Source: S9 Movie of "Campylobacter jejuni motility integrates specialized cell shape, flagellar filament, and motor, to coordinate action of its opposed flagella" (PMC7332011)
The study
C. jejuni carries one flagellum at each pole. The authors label the flagellar filaments with a fluorescent dye and film swimming cells at high speed, to learn how two opposed flagella work together and what motor rotation, filament composition, cell shape and the viscosity of the medium contribute.

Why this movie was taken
The authors occasionally came across cells in which one flagellum was paralysed, for unknown reasons, and used them to study the role of motor rotation. The strain is probably their labelling strain, flaA S397C (called WT); the caption does not name the strain or the medium. By the general protocol, filaments carry a DyLight maleimide dye (here presumably DyLight 488, green) and cell bodies the membrane stain FM 4-64 (presumably red). The minor flagellin FlaB, next to the cell, is not labelled in that strain. Single panel, epifluorescence, 2.5 ms per frame, 0.60 s in all. Field 16.0 × 10.1 µm; no printed clock or scale bar.

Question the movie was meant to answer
As the cell moves, how does each filament behave, and where does it lie relative to the cell body?

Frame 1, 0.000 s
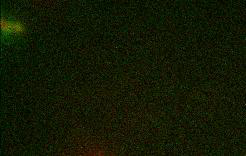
*Campylobacter jejuni* is a helical rod with one flagellum at each pole. At each pole an ion-driven rotary motor turns a short hook and a long helical filament, mostly FlaA, with a FlaB stretch next to the cell that should be dark here. The arrangement poses a mechanical problem: if both filaments extended outward and turned to push, their thrusts would oppose each other. In some other polarly flagellated bacteria, such as *Shewanella putrefaciens*, a filament can fold back and wrap around the body, which suggests one way out. A cell with one paralysed motor can show whether a filament's position depends on its own rotation, or whether drag and the turning body can set it passively.

At the start, a cell is only partly within the field, at its edge. FM 4-64 membrane signal and filament dye overlap along the visible 1.5 µm or so, with a diffuse filament glow beside it. Filament may therefore lie against the body, but blur or spectral bleed-through could produce the same overlap. Neither filament can be traced, so which one is paralysed and which pole leads remain unknown, and a single frame cannot show swimming. The membrane-stained blur at another edge is probably a second, out-of-focus cell.

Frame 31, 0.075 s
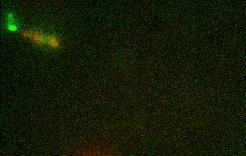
The cell is swimming with thrust from at least one working motor. Its leading pole advances about 2.6 µm in 0.075 s, roughly 35 µm/s, and the whole 2.7 µm body is now in view.

Behind it the cell brings in a bright, compact filament at the lagging pole. From 0.067 s this filament takes a new form in every 2.5 ms frame: tilted, then a rod lying along the swimming axis, then kinked, then by 0.075 s upright and bent. That is what a short helix spun by its motor should show, so the lagging flagellum is probably the working pusher, although its rate cannot yet be read. The short dark gap before it fits the unlabelled FlaB stretch and hook.

Filament dye also lies along the leading part of the body, while the rear is mostly membrane stain. That uneven mix makes simple bleed-through less likely and supports a leading-pole filament folded back against the body. Its glow began beside one flank and now overlaps the body, a drift over tens of milliseconds. This slower filament is the candidate paralysed one, but it is too defocused for any helical turns to be resolved.

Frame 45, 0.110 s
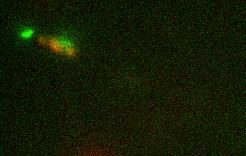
The lagging flagellum is spinning and pushing the cell steadily forward, about 1.1 µm in 0.035 s (roughly 32 µm/s).

That filament runs repeatedly through the same views: a rod along the swimming axis at 0.077, 0.085, 0.097 and 0.105 s, upright and bent at 0.083, 0.095 and 0.102 s, and foreshortened or kinked between. The series returns after 20 ms as three cycles, which would be about 150 turns per second, although sampling every 2.5 ms could alias a faster spin. The images stay crisp because the filament is short and each exposure freezes much of the motion, so crispness is no sign of paralysis. The body's membrane lobes also return after about 20 ms, as a helical body counter-rotating near 50 turns per second would show.

The dye along the leading half changes far more slowly. It stays diffuse and its centre drifts from about 0.15 to 0.4 µm off the body axis, bulging from one flank by about 0.098 s. That offset argues against bleed-through. It fits a leading-pole filament swept back beside the body and out of focus, probably the paralysed one; no wrapped turns are resolved.

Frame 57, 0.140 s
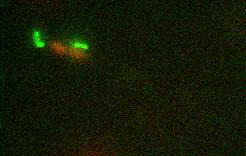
The cell keeps swimming, advancing about 0.8 µm in 0.030 s (roughly 26 µm/s), while its two filaments behave differently.

The lagging filament goes on cycling: upright and bent at 0.115, 0.127 and 0.140 s, a rod along the swimming axis at 0.117 and 0.130 s, and kinked at 0.112, 0.125 and 0.137 s. Each 12.5 ms interval holds two such cycles, so the filament turns about 150-160 times a second if it is not aliased. A motor-driven pusher would do this.

The leading filament sharpens as it comes into focus, ending as a segment nearly 1 µm long against the leading half of the body. Its centre stays about 0.5 µm off the body axis on one flank throughout, without travelling along or around the body, while the pusher makes more than four turns. It therefore looks paralysed and swept back by drag. The body's membrane lobes still cycle in about 20 ms beneath it, so it does not roll with the body either. No encircling turns are seen, and a wrapped filament should cross the body.

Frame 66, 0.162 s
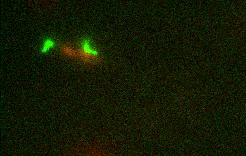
The leading filament begins to lift from the body while the lagging pusher drives the cell about 0.77 µm in 0.022 s (near 34 µm/s).

The leading filament lies flat along the same flank until about 0.155 s. Its rear part then rises away from the body, making an elbow, while its front stays near the leading pole. A tightly wrapped filament should cross and hug the body, so this one looks swept back but loosely held, probably paralysed and dragged. The slow change is probably its helical curve turning into profile; flexing in the flow could look similar.

The lagging filament changes much faster. It is a rod along the swimming axis at 0.142 and 0.155 s, kinked at 0.150 and 0.162 s, and upright or foreshortened between. Each 12.5 ms interval holds two cycles, again near 150-160 turns per second, with aliasing still possible. A motor-driven helix does this; a passive filament does not.

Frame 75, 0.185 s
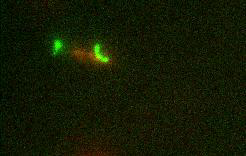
The cell is being driven by its lagging flagellum, while the leading filament behaves as a paralysed appendage; the body advances roughly 0.8 µm in about 0.022 s (near 35-38 µm/s).

The lagging filament reorients within single 2.5 ms steps. It shows a tilted rod at 0.162, 0.170 and 0.177 s, and a dim, smeared form at 0.165, 0.172 and 0.180 s. With the earlier cycles this fits about 130-150 turns per second, though still faster spin could alias.

The leading filament instead keeps one sharp arc, about 1.3-1.5 µm long, like part of a helical turn, for the whole interval. Its front end stays near the leading pole and its rear part stands off the same flank. This is not the close, encircling wrap expected around the body. Drag has probably swept it back without wrapping it, so motor rotation may be needed for wrapping. The body's membrane lobes complete about one cycle in this time, so the body is rolling near 50 turns per second while the arc holds still. The filament is therefore not rigidly carried by the body; its hook or unpowered rotor probably lets it slip.

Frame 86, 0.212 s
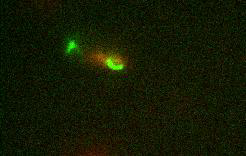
The cell keeps swimming, about 1.0 µm in 0.027 s (near 38 µm/s), while the leading filament passes slowly across its body. The filament's rear part begins off one flank, lies obliquely across the body by about 0.200 s, and by 0.212 s the arc borders the opposite flank. Its front end stays near the leading pole throughout.

The body itself rolls much faster: its membrane lobes go through more than one 20 ms cycle, near 50 turns per second, while the filament makes only this single crossing. A filament fixed to the rolling body would have changed flanks two or three times. The paralysed filament therefore turns slowly on its own axis of attachment, most likely dragged round by the rolling body through a slipping hook or rotor, although weak motor rotation could look similar.

The lagging filament changes faster still, from a dim, two-lobed form at 0.200 s to a compact rod one 2.5 ms frame later, as expected of a motor-driven pusher. The leading filament still shows one short arc and no encircling turns, so body roll and drag have not visibly produced a wrap.

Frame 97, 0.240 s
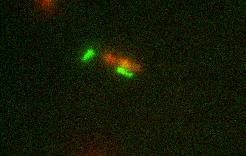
The cell keeps swimming on its lagging flagellum, advancing about 0.9 µm in 0.028 s (near 32 µm/s), while the leading filament shifts from partly overlapping the body to lying wholly beside the flank it has crossed to. Its curve flattens by 0.240 s but never crosses back or encircles the body; its centre ends about 0.45 µm off the axis, opposite to where it lay at 0.185 s. The membrane signal comes into better focus and resolves into lobes that go on cycling in about 20 ms, so the body rolls more than once in this interval. The filament's much slower passage again shows that it slips relative to the body.

The lagging filament still changes fastest: a tilted rod at 0.217 s, a dim smear at 0.223 s, a spot at 0.225 s, and rods again at 0.232 and 0.240 s. Over the surrounding frames the cycle averages about 7 ms, near 140 turns per second; because that is not a whole number of frames, the same view does not return exactly each time. Aliasing of a faster spin remains possible. The contrast between a busy pusher and a sluggish, unwrapped leading filament holds.

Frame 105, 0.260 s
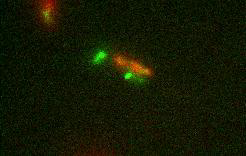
The cell keeps swimming on its lagging flagellum, advancing about 0.75 µm in 0.020 s (near 37 µm/s), while the leading filament turns slowly in place beside the body. Its arc changes steadily over about 15 ms: the rear end, near midcell, condenses to a sharp spot, and the part nearer the leading pole dims and blurs. The filament has probably turned so that its rear end is seen nearly end-on and its front part leaves focus. The body's membrane lobes complete about one full cycle meanwhile, but the filament keeps to the same flank, with no encircling turn. It is therefore not locked to the body's roll; slow slip at the hook or rotor, or flexing, would fit.

The lagging filament instead goes from a dim, elongated smear at 0.257 s to a compact tilted rod one frame later, as a working motor would produce.

A second swimming cell, separate from the stationary out-of-focus blur, is entering the field with filament dye over its membrane signal. This could be a wrapped filament, but its blur prevents a secure comparison.

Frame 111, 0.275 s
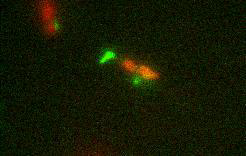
The cell is still driven by its lagging flagellum, advancing about 0.5 µm in 0.015 s (near 36 µm/s). That filament shows a tilted rod at 0.260, 0.268 and 0.275 s, with steeper, dim or spot-like forms between, in keeping with about 130-145 turns per second; aliasing remains possible.

The leading filament changes only gradually: its front part fades, then its rear end near midcell dims and blurs by 0.275 s. It is probably turning slowly out of focus. The membrane lobes meanwhile pass through most of a roll, yet the filament stays beside the same flank. It neither slides along the body nor encircles it.

In the second cell, which is advancing pole-first at about 45 µm/s, a spot of filament dye moves from over the body to one flank by 0.265 s, nearly vanishes, then appears at the other flank by 0.275 s. A wrapped filament passing behind the body would do this, perhaps making the contrast missing in the paralysed leading filament, but blur leaves it tentative.

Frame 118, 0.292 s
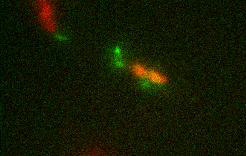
The second cell appears to reverse, while the paralysed cell keeps swimming on its lagging flagellum, advancing about 0.65 µm in 0.017 s (near 38 µm/s).

In the second cell, filament dye lies along one flank until 0.280 s, then stands beyond the pole by 0.285 s and extends off it by 0.292 s. The body, which had been entering pole-first, backs away by about 0.3 µm. This would fit a motor switching direction, so that a filament folded or wrapped around the leading end unwraps and becomes the rear pusher. The encircling turns were never resolved, and tilt or focus could contribute.

The paralysed cell's lagging filament again shows a tilted rod at 0.275 and 0.290 s, with dim, spread forms at 0.278, 0.285 and 0.292 s, which supports a cycle of about 7-7.5 ms; aliasing is still possible. Its leading filament only sharpens against the same flank around 0.285 s, then blurs. It keeps that flank while the body's lobes go on cycling, so it still slips relative to the rolling body and shows no wrapping.

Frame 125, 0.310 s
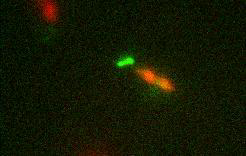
The second cell has now clearly reversed, which strengthens the earlier suggestion: its body backs away by about 0.6 µm in 0.017 s (near 35 µm/s), with the filament trailing from the pole that had been leading. That filament changes between rod, spot and dim blur within one or two frames, as a motor-driven pusher should. A motor switch that pulled it off the body remains the likely cause, though wrapping was never resolved.

The paralysed cell keeps swimming the same way, about 0.6 µm (near 34 µm/s). Its lagging filament repeats a dim, spread form at 0.292 and 0.300 s and a kinked one at 0.297 and 0.305 s, again 7.5 ms apart, although aliasing could still hide faster spin. Its leading filament stays a faint blur beside the same flank while the membrane lobes shift from two to three and back, consistent with a helical body rolling once in about 20 ms. The filament is probably out of focus, so this interval adds little about wrapping.

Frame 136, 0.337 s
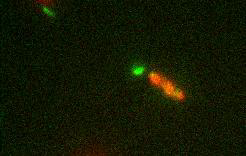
The lagging flagellum cycles regularly and still pushes the cell about 0.9 µm in 0.027 s (near 31 µm/s). The filament repeats three forms in step with a 7.5 ms cycle: a kinked rod at 0.310, 0.325 and 0.333 s, upright and spread at 0.320, 0.327 and 0.335 s, and compact at 0.315 and 0.337 s. That supports about 130-140 turns per second, although faster aliased rotation would look the same.

The body's membrane lobes repeat in 17-20 ms, the two- and three-lobed forms each returning once. They travel from the leading toward the lagging pole, as a helical body would appear to do if it screwed its way forward while counter-rotating, so the rolling body may add some thrust.

The leading filament stays faint and defocused, but it is on the move: haze beside the leading half gives way to dye over the body by about 0.335 s. It has left the flank it had kept since about 0.23 s and is slowly crossing back, as one blurred patch without encircling turns.

The second cell leaves at roughly 40 µm/s with its filament trailing, confirming that its reversal persists.

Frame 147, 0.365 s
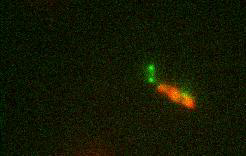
The leading filament completes a second, slow change of flank while the working motor pushes the cell about 0.87 µm in 0.028 s (near 31 µm/s). Its dye lies over the leading half at first, then shifts outward to form a patch by 0.365 s, nearly 0.4 µm off the axis, on the flank where it lay before 0.185 s. It crosses as one faint, defocused patch, with no turns winding over the body.

The lagging filament keeps its rhythm: upright and spread at 0.342, 0.350 and 0.365 s, kinked at 0.348 and 0.355 s, and compact at 0.337 and 0.360 s, all spaced by multiples of 7.5 ms. This supports about 130 turns per second, still subject to aliasing.

The body counter-rotates at about 50 rolls per second: its three-lobed then narrow-rear sequence at 0.337-0.342 s returns at 0.360-0.365 s. At that rate a rigidly attached filament should switch flanks about every 10 ms, yet this one has taken over 0.1 s to go from one flank to the other and back. It is not carried rigidly by the body, and probably slips at its hook or unpowered rotor.

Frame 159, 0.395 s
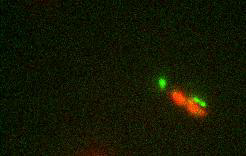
The cell's body rolls under its working motor while the paralysed leading filament stays unwrapped on one flank. That filament sharpens from a faint patch by 0.375 s and holds a short, nearly straight segment, about 0.9 µm long, beside the leading half until 0.395 s. No dye crosses the body. Its front end stops short of the pole, as an unlabelled FlaB stretch and hook would leave it.

Meanwhile the body's membrane lobes go on cycling at close to 50 per second, passing from two broad lobes through three and a narrow rear and back. A rigidly fixed filament should have changed flanks two or three times, so this one probably swivels at a loose hook or unpowered rotor.

The lagging pusher is upright at 0.365, 0.372 and 0.380 s and sideways at 0.370, 0.377 and 0.385 s. These 7.5 ms repeats fit about 130 turns per second, aliasing aside. It drives the cell about 0.9 µm (near 30 µm/s). Swept-back position thus needs no rotation, whereas wrapping probably does.

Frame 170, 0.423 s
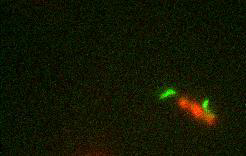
The paralysed leading filament lifts off the body while the lagging flagellum keeps pushing the cell, about 0.8 µm in 0.028 s (near 28 µm/s). The filament lies as a nearly straight segment along one flank until 0.405 s. By 0.410 s its rear part has lifted into an elbow, and by 0.423 s that free end stands out into the medium, while fainter dye runs forward over the leading end. The same sequence, flat on this flank and then an elbow, was seen between 0.140 and 0.170 s, about a quarter of a second earlier. It is therefore more likely a stiff helical arc turning slowly into profile than random flexing, and a filament actively wrapped around the body should instead be held close to it.

The body's narrow-rear, three-lobed form at 0.405 s returns at 0.423 s, part of its cycle of about 20 ms, yet the filament keeps its flank. That supports slip at its hook or rotor.

The pusher is upright and bent at 0.405 and 0.412 s, compact at 0.395, 0.410 and 0.417 s, and sideways at 0.400 and 0.423 s, all fitting the 7.5 ms cycle, with aliasing still possible.

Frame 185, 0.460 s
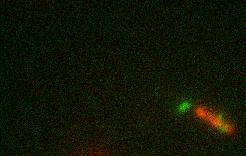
The lagging flagellum keeps driving the cell, about 1.2 µm in 0.037 s (near 33 µm/s), while the paralysed leading filament stands off the body and then swings slowly back over it. Its free rear end projects from the same flank from 0.423 to 0.440 s, dims by 0.448-0.455 s, and by 0.460 s leaves only faint dye lying obliquely over the leading half.

This oblique pass repeats the one at 0.200 s, in the same direction and after the same standing-off arc, about 0.26 s later. The paralysed filament therefore seems to turn as one stiff arc about four times a second, either right round the leading half or swinging from flank to flank; its defocused return leaves that open. It is not evidence of encircling turns.

The body's three-lobed form at 0.423 s returns near 0.440 and 0.460 s, a roll in about 20 ms. The filament thus turns more than ten times slower than the body, so slip at its hook or rotor remains likely.

The pusher looks similar at 0.423 and 0.430 s, and is a bright spot with a tail at 0.440, 0.448 and 0.455 s, fitting the 7.5 ms cycle, though faster aliased rotation would too.

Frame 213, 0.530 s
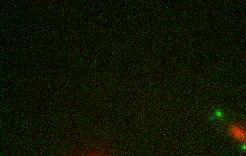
The paralysed leading filament finishes crossing the body to the opposite flank and stays unwrapped, while the lagging flagellum drives the cell out of the field, about 2.4 µm in 0.070 s (near 34 µm/s). From its oblique pass at 0.460 s, the filament overlaps the leading half at 0.472 s. From 0.482 to 0.530 s it lies along the flank away from the one it had lifted from at 0.410-0.440 s, although its forward part is progressively cut off. It took the same side after its earlier pass, from about 0.23 s, which supports a slow cycle of about a quarter of a second.

The body's three-lobed form at 0.460 s returns at 0.482 s, and its two-lobed form at 0.472 s returns at 0.495 s, close to the 50 rolls per second seen earlier. The leading filament does not share that repeat, so slip at its hook or rotor remains probable.

The pusher is a compact rod at 0.460 and 0.482 s, spread upright at 0.472 and 0.495 s, and a spot at 0.507 and 0.530 s. These 22.5 ms repeats fit three 7.5 ms turns, which the frames between also show, but a faster aliased spin would fit them too.

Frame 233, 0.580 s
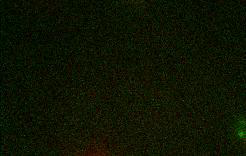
The lagging flagellum pushes the paralysed cell out of view, and its working filament is the last part to leave. Matching forms at 0.547 and 0.573 s put the advance at about 0.8 µm in 0.025 s (near 32 µm/s), so thrust holds to the end.

The pusher goes from a spot to an oblique smear, then shows two lobes at 0.547, 0.555 and 0.562 s, brightest first near the cell and later at the far end. Such gradual drift at 7.5 ms spacing would arise if sampling nearly matches a whole number of turns, so about 130 per second remains plausible but not proven.

The leading filament still lies beside its flank at 0.537 s, then leaves the field. In this cell, then, the paralysed filament lay swept back, passing slowly from flank to flank and sometimes lifting off, without a resolved wrap, while the body rolled about ten times faster beneath it. Drag and cell movement can probably fold a filament back, while wrapping probably needs its own motor; one cell with a short filament cannot prove that.

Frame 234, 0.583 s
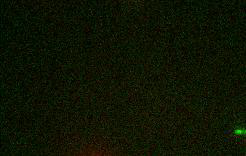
The lagging flagellum is still turning as the cell leaves. In one 2.5 ms step its filament changes from a spot with a spread, hazy upper part into a compact, bright rod trailing along the swimming axis. At least 0.8 µm of it remains in view.

The filament's free end now reaches about 0.3 µm further back, although the cell should have advanced nearly 0.1 µm. Backing up that far would require more than 100 µm/s, so this is probably a short driven helix turning to a new projection, not a reversal. Such a large change within one frame fits the fast rotation seen throughout and a motor still working, but a single step cannot fix its rate or direction.

The body and the paralysed leading filament are out of view, so this step adds nothing about wrapping; the contrast between a fast pusher and a swept-back, unwrapped paralysed filament rests on the earlier frames.

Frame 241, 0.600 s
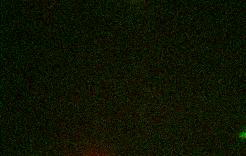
The lagging flagellum keeps turning until almost all of it has left the field, so the working motor pushes the paralysed cell throughout its visible run. Its filament is compact at 0.583 and again at 0.590 s, and upright and spread at 0.587 and again at 0.595 s. Both pairs are 7.5 ms apart, matching the earlier cycle and about 130 turns per second, although aliased faster rotation would look the same. The visible part shrinks from about 0.8 to 0.4 µm over 0.017 s. That is roughly 25 µm/s, a loose figure because the changing projection shifts the free end, but it supports the earlier view that the last backward step was rotation and not a reversal.

The paralysed leading filament is gone from view, so the answer stands: it lay swept back but without a resolved wrap while the other motor pushed. Drag can probably fold a filament back, whereas wrapping probably needs that filament's own rotation.

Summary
*C. jejuni* carries a rotary motor and helical filament at each pole, so two outward-pushing flagella would oppose each other. Here one cell swam across the field with apparently only one flagellum working. From about 0.075 s to its exit near 0.58 s it advanced at roughly 25-40 µm/s (mean about 32) without reversing. From its first full appearance the lagging filament changed projection in every 2.5 ms frame, cycling about 150 times per second early and about 130 later. That fits a driven helix, though aliasing could hide another rate. The body's membrane lobes cycled about 50 times per second and ran rearward, as a counter-rotating helical body would show.

The leading filament moved far more slowly. It lay swept back beside the leading half of the body on one flank (0.12-0.19 s), crossed obliquely near 0.200 s to the opposite flank (0.23-0.31 s), returned by 0.365 s, lifted off at 0.41-0.44 s and crossed again near 0.460 s. The sequence repeats after about 0.25 s, near four turns or swings per second. A second swimming cell entered around 0.24 s, reversed at about 0.280 s and left with its filament trailing.

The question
Mostly answered for this cell. The lagging filament extends behind the cell, separated from the body by a dark gap, and spins as a pusher. The leading filament is probably the paralysed one. It points back along the body from the leading pole but lies beside it, or stands off, as a single arc of about 1.3-1.5 µm, with no resolved encircling turns. Frames at 0.185 and 0.423 s show this best; 0.385-0.395 s shows it lying straight along one flank. Around 0.30-0.36 s it is too blurred to judge. In normal swimming the leading flagellum is wrapped and the lagging one unwrapped (PMC12445086), and a wrapped, rotating filament in the study's S3 movie shows bands that cross the body and change sides. Swept-back position therefore seems not to need rotation, while wrapping probably does. Paralysis is inferred from slow movement, and the labelled filament is short, which could itself limit wrapping.

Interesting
1. The leading filament turned or swung about 4 times per second while the body rolled about 50 times. It is therefore not locked to the body; an unpowered rotor or hook may let it slip, so the paralysed motor may lack drive and not be jammed. The two rates are fairly secure; the cause is not. Test: track a fiducial mark on the body together with the filament at higher frame rate, and compare stator-less *motA/motB* mutants with cells whose rotor is jammed.

2. One motor held about 30-40 µm/s. The leading flagellum may add little thrust in this medium, the unwrapped filament may cost little drag, or the rolling helical body may help to push. Speed is fairly secure; the meaning is not, without two-motor cells. Test: compare speeds of cells with two, one working or one missing flagellum, and of straight cells, across viscosities.

3. The second cell's filament moved from beside the leading end to beyond the pole within about 10-15 ms as the cell reversed. Motor switching may unwrap a filament quickly. Reversal is secure; unwrapping is tentative because of blur. Test: film many reversals in focus, including cells lacking CheY.

